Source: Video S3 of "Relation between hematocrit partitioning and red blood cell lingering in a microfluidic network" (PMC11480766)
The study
The authors drive rabbit red blood cells, re-suspended in a plasma-like, density-matched solution, through a PDMS microfluidic model of a microvascular bifurcation. They track single cells to study how they divide between the branches and whether some remain for a prolonged time at the junction ("lingering").

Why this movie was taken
It is the highest of three hematocrit conditions (feeding hematocrit 30%, measured tube hematocrit about 8.7%). Single greyscale view, inverted microscope, 40x air objective; no fluorescent label is described. One parent channel (left) splits symmetrically into two daughter channels (upper and lower right); the apex is where the daughters' distal walls meet. Channels are 9.6 µm wide and 8 µm high. Scale 0.16 µm per pixel (512 px, about 82 µm). Recorded at 395 frames/s, slowed five times; the file repeats frames, so the exact time per file frame is uncertain.

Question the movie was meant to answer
How do red blood cells move, change shape and position themselves across the channels before, at and after the bifurcation at this hematocrit?

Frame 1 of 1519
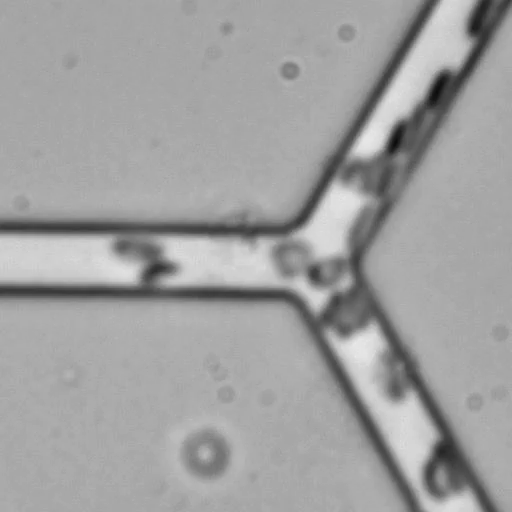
Rabbit red blood cells, anucleate and packed with haemoglobin, are being carried by plasma-like fluid through a rigid model of a capillary fork. A spectrin skeleton under a membrane with excess area lets such cells fold, tilt and recover. They are known to be about 6-7 µm across, so in these 9.6 µm channels they can pass each other but not avoid interacting. In microvessels generally, cells drift away from walls and follow the faster stream, and unequal entry into branches makes haematocrit uneven. The experiment asks how cells choose a branch, and whether some linger at the apex, where the dividing flow stagnates.

The suspension is sparse and clustered despite the 30% feed, consistent with the low tube haematocrit. Two cells travel almost side by side in the parent, one tilted. At the junction, one cell shows its disc face, another lies just short of the apex, and a third lies flattened along the upper daughter's distal wall. A cell or small group nearly spans the lower daughter's entrance. In both daughters most cells lie toward the distal wall, many edge-on in the upper one, leaving cell-poor fluid on the proximal side; probably they keep the position they had in the parent's central stream. One frame cannot show whether the cell near the apex is lingering.

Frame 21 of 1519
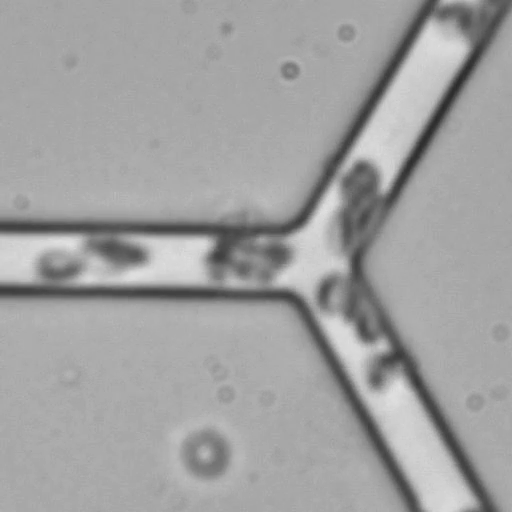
The parent stream is splitting cells between both daughters, and each cell's lateral position appears to steer its choice. The cell that lay near the apex has slipped into the lower branch, and the disc-facing one has gone up, so neither lingered. The side-by-side pair then separated: the cell on the upper side went up, its partner down. Both entered nearer mid-channel than the cells hugging the distal walls, supporting the idea that cells carry their cross-stream position into the branch.

After a brief cell-free gap at the junction, a compact train arrived and divided at the apex. Its cells crowded together, with elongated, overlapping profiles extending into both daughters; one group now tapers back to the apex in the upper branch while others line the lower one's distal wall. Probably slow flow there, plus contact between neighbours, stretches and briefly delays them. A cup-shaped follower appears to have turned down behind them, and another cluster is approaching. Cells therefore reach the fork in bursts; lasting lingering is not yet shown.

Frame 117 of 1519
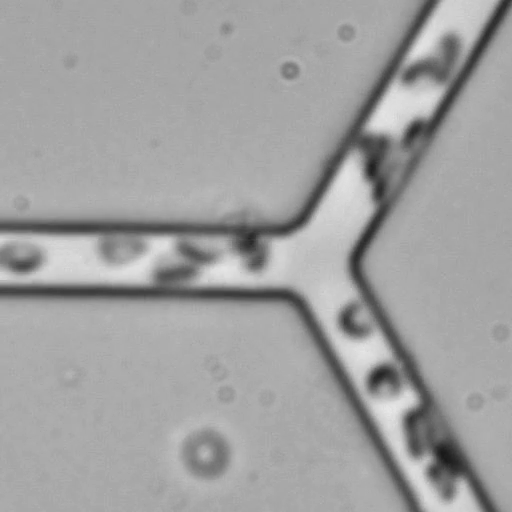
Successive clusters keep dividing at the fork, and the daughters' cell content swings as they do: the upper branch emptied near the junction and refilled while the lower one became sparse, then the lower filled again. Probably uneven arrivals and crowding, rather than a fixed branch preference, produce these swings.

One cell lingered visibly. It landed edge-on against the apex around frame 88, draped over the bare tip, then crept down the lower distal wall until about frame 106 before later cells joined it. It slid only about 2-3 µm in every three file frames, while cells in the parent covered about 17 µm and cells in a daughter about 8 µm. Near-stagnant fluid and wall contact probably slowed it. It did not block the fork, since others passed on both sides, and the apex is now bare.

In the lower branch, two cup-shaped cells travel near mid-channel behind a distal-wall cluster, their hollows facing that wall; uneven shear probably bends their flexible membranes this way. In the upper branch, a group slants across to the proximal wall, so the distal bias noted earlier is only a tendency, probably overridden when neighbours crowd together.

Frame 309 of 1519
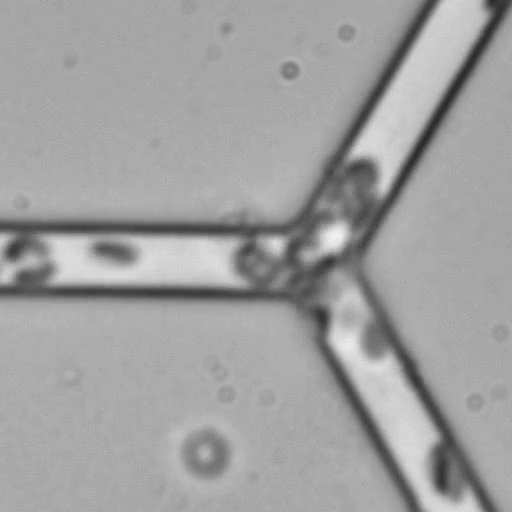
The junction has gone from routine splitting to its densest crowding so far. Earlier in this interval cells divided in bursts, and individual cells lingered at the apex: one draped there (frames 148-154) and slid down the lower distal wall, one crept up the upper branch (172-181), and another bent over the tip and again slid down (247-259). Cells on the tip can therefore be drawn off either way.

After the stream thinned, a long, dense train filled the parent. While it came down, the parent stream slowed by about a quarter and cells in both daughters slowed somewhat too, recovering as the train divided. Its own drag probably contributed, although uneven frame timing could mimic part of this.

The compact mass now spanning the end of the parent and the upper entrance is that train breaking on the apex; it also reaches the lower branch's proximal corner. Several rounded outlines suggest red cells packed and overlapping in depth. A very bright core could be light focused by that packing, or a larger refractile body such as a leukocyte or clump; this frame cannot decide. The upper branch had nearly emptied before it arrived, so there is no sign yet that it diverts followers.

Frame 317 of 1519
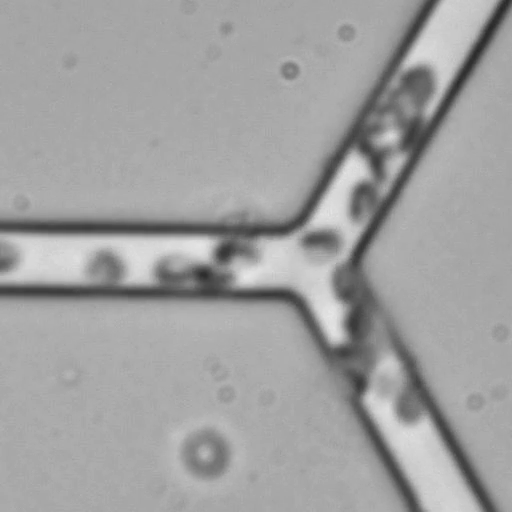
The packed mass came apart and cleared, so it was a transient crowd of deformable cells rather than a plug. It split: one compact cluster was carried up the upper branch, while the other group entered the lower one, spreading diagonally from its proximal wall. The upper cluster travelled at about half the speed of a single parent cell behind it, as expected when flow divides between equal channels, so there is no sign that it choked its branch. The lower group moved more slowly, perhaps from wall drag or crowding.

The cluster's bright core shrank and broke up as its cells shifted, favouring light focused between red cells over a leukocyte.

Last to leave was an elongated profile across the junction, probably two overlapping cells. One became a cup-shaped cell in the upper branch; the other now rests against the apex's lower side, a possible brief lingerer. The single follower is turning up, and the next burst is arriving as a formerly side-by-side pair, now staggered.

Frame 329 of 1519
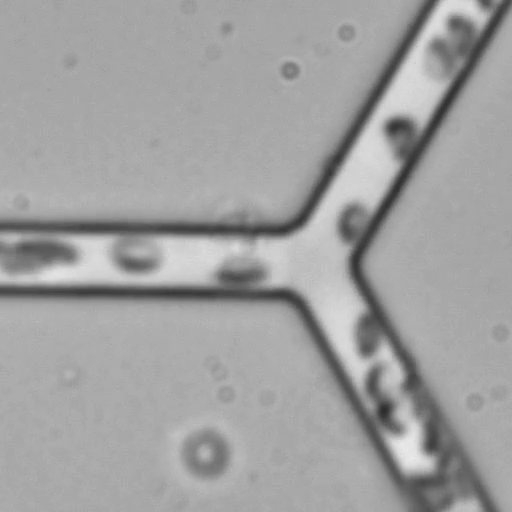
The junction kept sorting cells by their position across the parent and then emptied without retaining any. The upper cell of the staggered burst went up, and its lower partner, apparently two overlapping cells, went down. The next two cells divided by only a slight offset: the one just below the midline went down, and its nearly central follower slowed sharply beside the apex, then went up. The suspected lingerer slid steadily off the apex along the distal wall, so it did not linger.

In the lower branch, the two later cells bend into cups whose hollows face the distal wall, as seen before. They move at about the speed of cells in the upper branch and gain on the slower, wall-spanning group ahead. Flow is therefore still shared about equally, and that group probably lags because of wall drag. Such catching-up could rebuild clusters downstream.

The next cells approach stretched along the flow, probably tilted or sheared, the first low in the parent.

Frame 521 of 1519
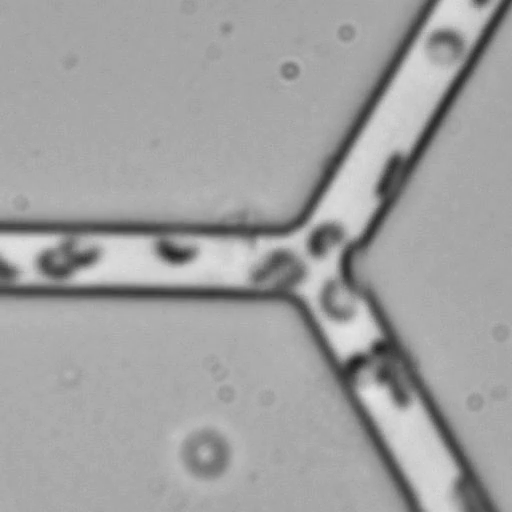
A red cell is now draped over the apex and lingering, as single cells did earlier. Its dark profile curves around the tip and reaches a short way into both daughters. Flow into the two branches probably pulls on its ends in opposite directions, folding the flexible membrane over the dividing point while near-stagnant fluid and wall contact hold it. The apex was bare at about frame 505; the cell came in with an edge-on stack and was on the tip by about frame 514, and has kept its place while its stack neighbours left along both distal walls.

The cell has not blocked the fork: two curved cells are passing on either side, one turning up and one down, while an apparently overlapping pair follows. It probably narrows the path and could deflect them slightly.

Before this, a dense burst lined both sides of the apex and cleared, leaving both daughters sparse. Later groups refilled both, so neither branch held a lasting advantage. Face-on discs, cups and edge-on cells arrived together, showing that confinement imposes no single shape.

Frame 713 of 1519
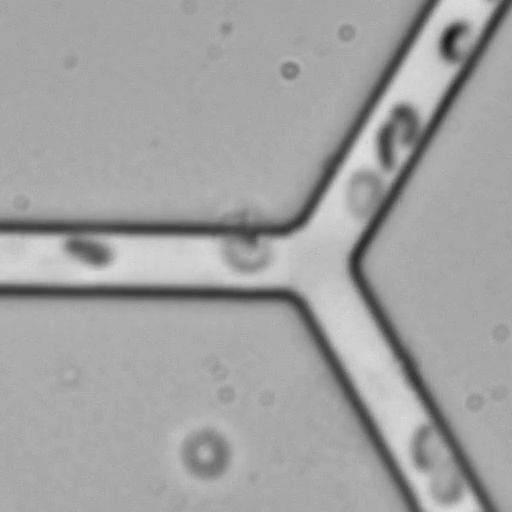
Two long occupations of the apex are now over. The draped cell stayed on the tip until about frame 532, then drew out into the lower branch and slid along its distal wall, leaving the tip nearly bare at about 538. The parent stream moved well over 100 µm meanwhile, so this was single-cell lingering, not just slow passage.

An edge-on stack then packed the junction, and the tip stayed covered throughout the densest traffic. The long, dark profile wrapped into both daughters proved to be at least two cells: by about frame 592-601 it had parted, one piece creeping up the upper distal wall and the other down the lower one. Crowding hides whether the same cells had been there since the stack arrived. Another cell draped over the tip at about 616-622 and was drawn into the upper branch. None plugged the fork, as cells kept entering both branches.

A looser file of discs and tilted cells followed, and the apex is now bare. In the sparse daughters, cups now open toward the distal wall in both branches. This mirror symmetry supports shaping by the dividing flow, although the hook-shaped cell in the upper branch shows that cells still vary.

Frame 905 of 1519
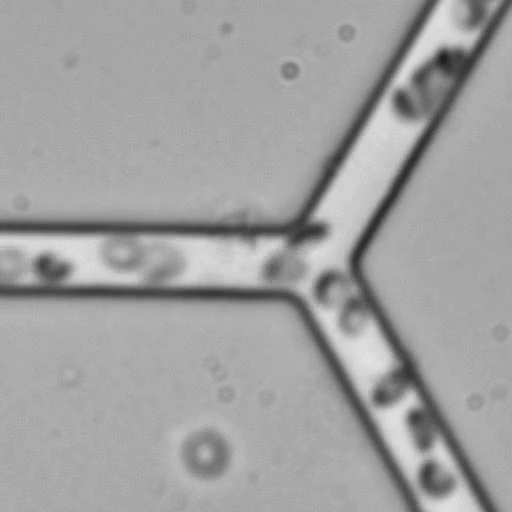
The fork keeps cycling between crowding and clearance, and the apex is repeatedly occupied without keeping a permanent resident. Two thick profiles met at the tip, briefly joined by a thin strand, then parted, one up and one down, leaving the tip bare: probably two neighbouring cells drawn apart by the diverging streams.

A later cell lingered clearly. It landed edge-on at about frame 790, draped over the tip, and by about 802-811 had been drawn into a long, thin profile along the lower branch's distal wall, its rear still near the apex. Probably the flow stretched its flexible membrane while slow near-wall fluid held its tail. Meanwhile a chain filed along the lower branch's proximal wall while the upper entrance held few cells; the distal-wall cell and crowding probably pushed the chain aside. Later cells rested only briefly on the apex's upper side, and it is now bare again.

Now an edge-on cell hugs the upper proximal corner, suggesting that cells near the parent's wall enter along the proximal wall. The upper entrance is otherwise empty while the lower branch carries a file, another temporary imbalance.

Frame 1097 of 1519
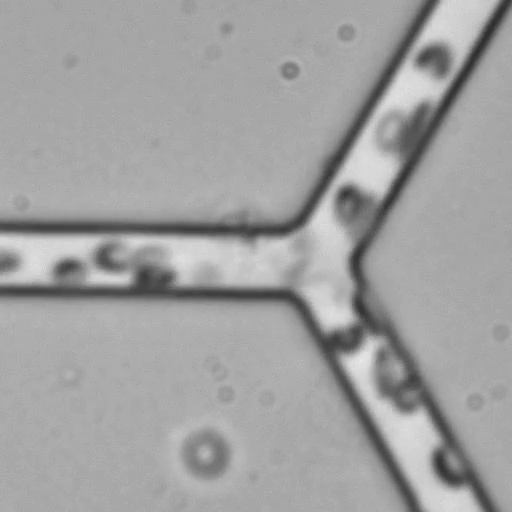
The fork keeps sorting cells in bursts, and the imbalance seen earlier has gone: the upper entrance filled with a tilted stack, the lower branch then became crowded and nearly emptied, and both now carry cells. This again points to uneven supply rather than a fixed preference.

Contact at the apex remained brief or ambiguous. Cells repeatedly lay along its lower side, but a bare tip between some of these occupations favours successive visitors. Now a thin profile hugs the lower distal wall just past the apex, probably a flattened cell leaving or held by slow near-wall flow. A compact cell occupies the opposite, proximal wall, as another did at that corner earlier, supporting entry along the near wall for cells low in the parent. Faint shapes in the junction are too blurred to count as cells.

One approaching cell's hollow appears to face downstream, unlike the trailing hollow of classic capillary "parachutes". Tilt could explain this, but shape clearly varies before the fork too. Its cluster follows a gap, so another burst is coming.

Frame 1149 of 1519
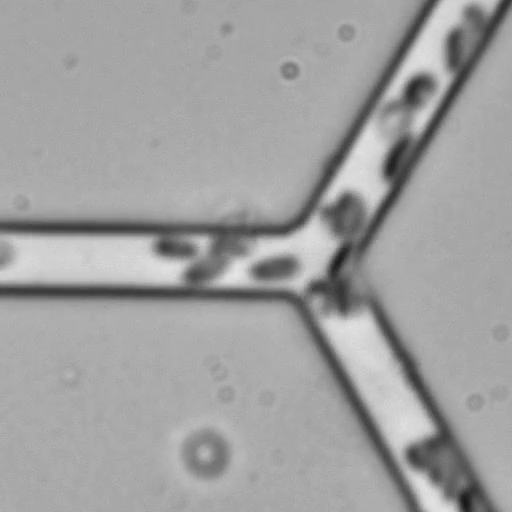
The cell flattened just past the apex did not linger: the tip was soon bare, and the cell was probably carried along the lower distal wall, so slow near-wall flow only delayed it briefly. The expected burst then packed the junction and split. Its lower part became a layered file along the distal wall, while cells in the upper branch were more spaced, some showing pale-centred disc faces near mid-channel.

A later cluster spread across the junction without settling on the apex. Now a ragged group spans the lower entrance, with a long cell-free stretch ahead of it, while the upper branch carries a file. An edge-on cell lies against the apex's upper side, almost touching that group; it could be draped there or simply passing.

Approaching cells are elongated along the flow, probably discs seen edge-on or stretched by shear, and fluid nearly free of cells follows them. That gap should show whether the apex cell stays once crowding eases.

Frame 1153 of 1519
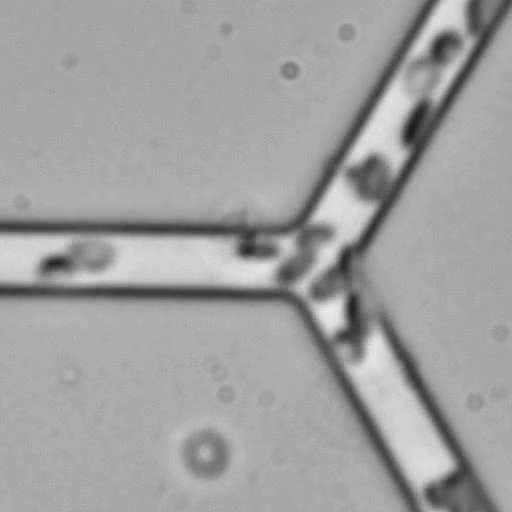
The edge-on cell at the apex is now clearly being held back while its neighbours move on. It shifted only about 1 µm, whereas the cell just ahead in the upper branch advanced roughly 7 µm and cells in the parent about 14 µm. Near-stagnant fluid and wall contact probably hold it. The ragged group that almost touched it has slid several µm into the lower branch, opening a gap, so the two were probably separate cells rather than one draped across the tip. The interval is too short to call this lasting lingering.

The held cell may already be affecting the next arrival. That cell, slightly below the parent's midline, covered less distance than its followers and swung oblique, one end near the apex cell and the other toward the lower branch. Diverging flow alone could turn it. Behind it, two followers crowd the junction, the upper one curving into the upper branch. Another pair has already entered the parent, so the expected gap is short.

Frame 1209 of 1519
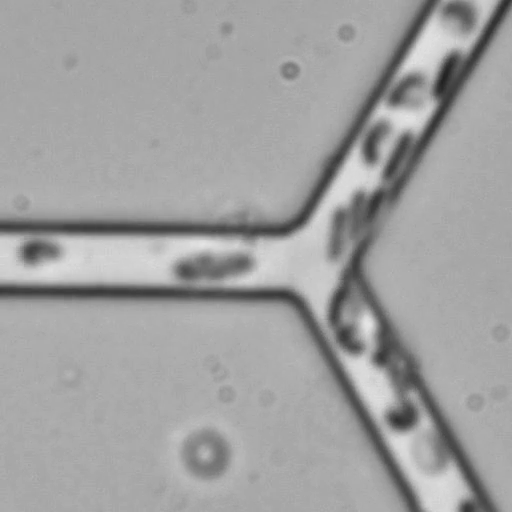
The cell held at the apex did linger, but not for good. From about frame 1150 to 1165 a single dark profile appears to have stayed on the tip, bent by the two diverging streams, while the parent stream advanced some 80 µm. It then crept down the lower branch's distal wall, behind another slow, flattened cell, and the tip was clear by about 1174-1180. Crowding around 1153-1156 leaves a small doubt about its identity. Cells were still arriving, so release did not need the supply to stop.

The next burst loaded the apex again. Thin, edge-on cells pressed against it in turn and left up the upper branch, then a thick, overlapping mass crossed into both daughters. That mass has now parted: edge-on cells lie layered beside one another in the upper branch, while a hooked profile in the lower one trails a narrow end back to the tip. Probably the flow is drawing a flexible cell off the apex while its rear lags in slow fluid, although overlapping cells could look the same.

Cups in the upper branch and the hook below open toward the distal walls, again supporting shaping by the dividing flow. In the parent, an end-to-end pair approaches a nearly clear junction.

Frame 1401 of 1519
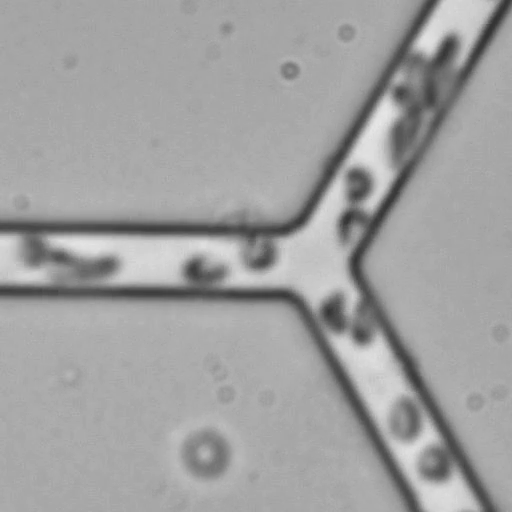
The fork again handled heavy traffic while single cells lingered on the tip. An edge-on cell settled against the apex at about frame 1246, stayed about 15 file frames and was drawn up into the upper branch as a burst struck it. A second landed at about 1303-1306, curved directly over the tip and stayed until about 1327 while a dense stack hit it and split around it. It then slid down the lower distal wall through about 1345 as one thin, continuous profile. The parent stream moved more than 100 µm during its stay on the tip. This is one cell creeping off through slow near-wall fluid, not successive visitors, and the opposite exits show that a lingering cell's branch is not fixed.

The tip is now bare while cells still arrive, so release does not require the supply to stop. Both daughters now carry cells, including two abreast at the lower entrance, so neither branch is favoured. A cup beside the apex and another at the lower entrance open toward the distal walls. However, two staggered cells in the parent are already cupped, one apparently opening partly downstream. The dividing flow therefore probably reorients or deepens some cups rather than creating them all.

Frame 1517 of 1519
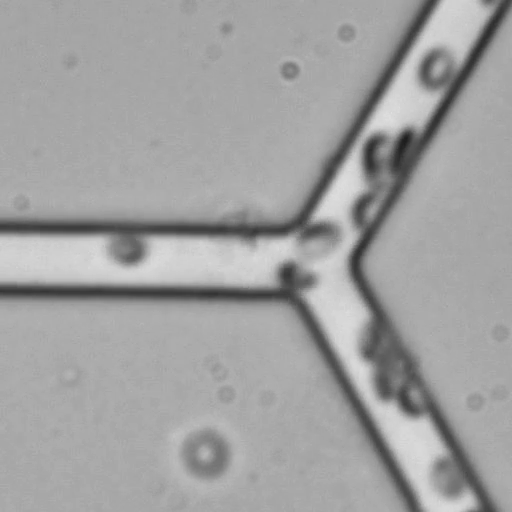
The fork passed another full cycle of crowding and clearance and again ended with no cell on the tip. A burst packed the junction, with one long profile bent against the apex's upper side that was drawn into the upper branch, while a chain entered the lower one. As supply thinned, one curved cell touched the tip at about frame 1474 and slid down the lower distal wall at about 4-5 µm per three file frames, roughly half to two-thirds of the usual daughter speed: slowed, but not held. A close file of discs and cups then filled the parent and divided, leaving the apex bare.

Now a cell low in the parent folds at the lower proximal corner while one higher up turns into the upper branch, again fitting position-dependent sorting. A cell at that corner during the preceding file had moved on within three file frames, and the corner was bare just before this one arrived, so cells pass it rather than being held there.

Both daughters carry clusters mostly along the distal walls, and one cell follows in the parent. Overall, the movie shows repeated, reversible lingering of single cells at the apex, with traffic dividing around them.

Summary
Haemoglobin-filled rabbit red cells, flexible because their membranes have excess area over a spectrin skeleton, are carried through a rigid capillary-sized fork. The dividing flow appears to sort them by position across the parent: cells on the upper side usually went up and their lower partners down (frames 1-21, 317-329). Cells advanced about 17 µm in the parent and 8 µm in each daughter per three file frames, as expected when flow divides about equally. They arrived in bursts, so the daughters' cell content swung without a lasting preference. The densest crowd was a long train that briefly coincided with slower flow, broke on the apex (309) and cleared by 317, so it was not a plug. Single cells repeatedly lingered: they draped over the apex, stayed while traffic passed on both sides, then crept off along a distal wall (about 88-106, 514-532, 790-811, 1306-1345). Near-stagnant fluid and wall contact probably held them. From about 541 to 616 the tip stayed covered through dense traffic, by more than one cell. The movie ended with a bare apex. Durations are in file frames, because the file repeats some.

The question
The movie answers most of this. Before the fork, cells travel near the centre as tilted discs, edge-on profiles or cups, single or in staggered pairs (1, 317, 1401). At the fork, they turn, fold and flatten, and some linger on the apex (521, 1149-1153). Afterwards, they lie on average about 1 µm to the distal side of mid-channel in both daughters, often as cups opening that way (713, 1517), although crowding can push cells to the proximal walls (117, 317, 905). Lingering by single cells is shown; its effect on partitioning is not, and in the densest traffic overlap hides identities. By the same measure, cells covered the tip in about 36%, 47% and 64% of examined images at 10%, 20% and 30% feed. Relays count too, so this does not show longer stays per cell.

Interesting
1. Cups in the two daughters open toward opposite distal walls, as near mirror images (713), yet some cells are cupped in the parent (1401). The fork may reorient existing cups rather than create them. I am moderately sure of the symmetry, less of the cause. Track single cells through the fork, comparing normal with chemically stiffened cells.

2. A held apex cell may steer the next arrival: at frame 1153 the follower lagged its own followers and swung oblique beside it. Occupants could thus alter sorting. Confidence is low, since diverging flow could turn it alone. Compare branch choice for cells entering at matched positions with the apex bare or occupied.

3. Lingering cells left into either branch, some down (1306-1345) and others up (1246-1261, 616-622), sometimes as a burst struck them. Neighbours may help decide when and where a balanced cell tips off, but wall contact alone could too; confidence is low. In living vessels, stiffened cells linger less (PMC13351919), so softness probably matters. Compare release times and branch for normal and stiffened cells, with isolated cells and with bursts.

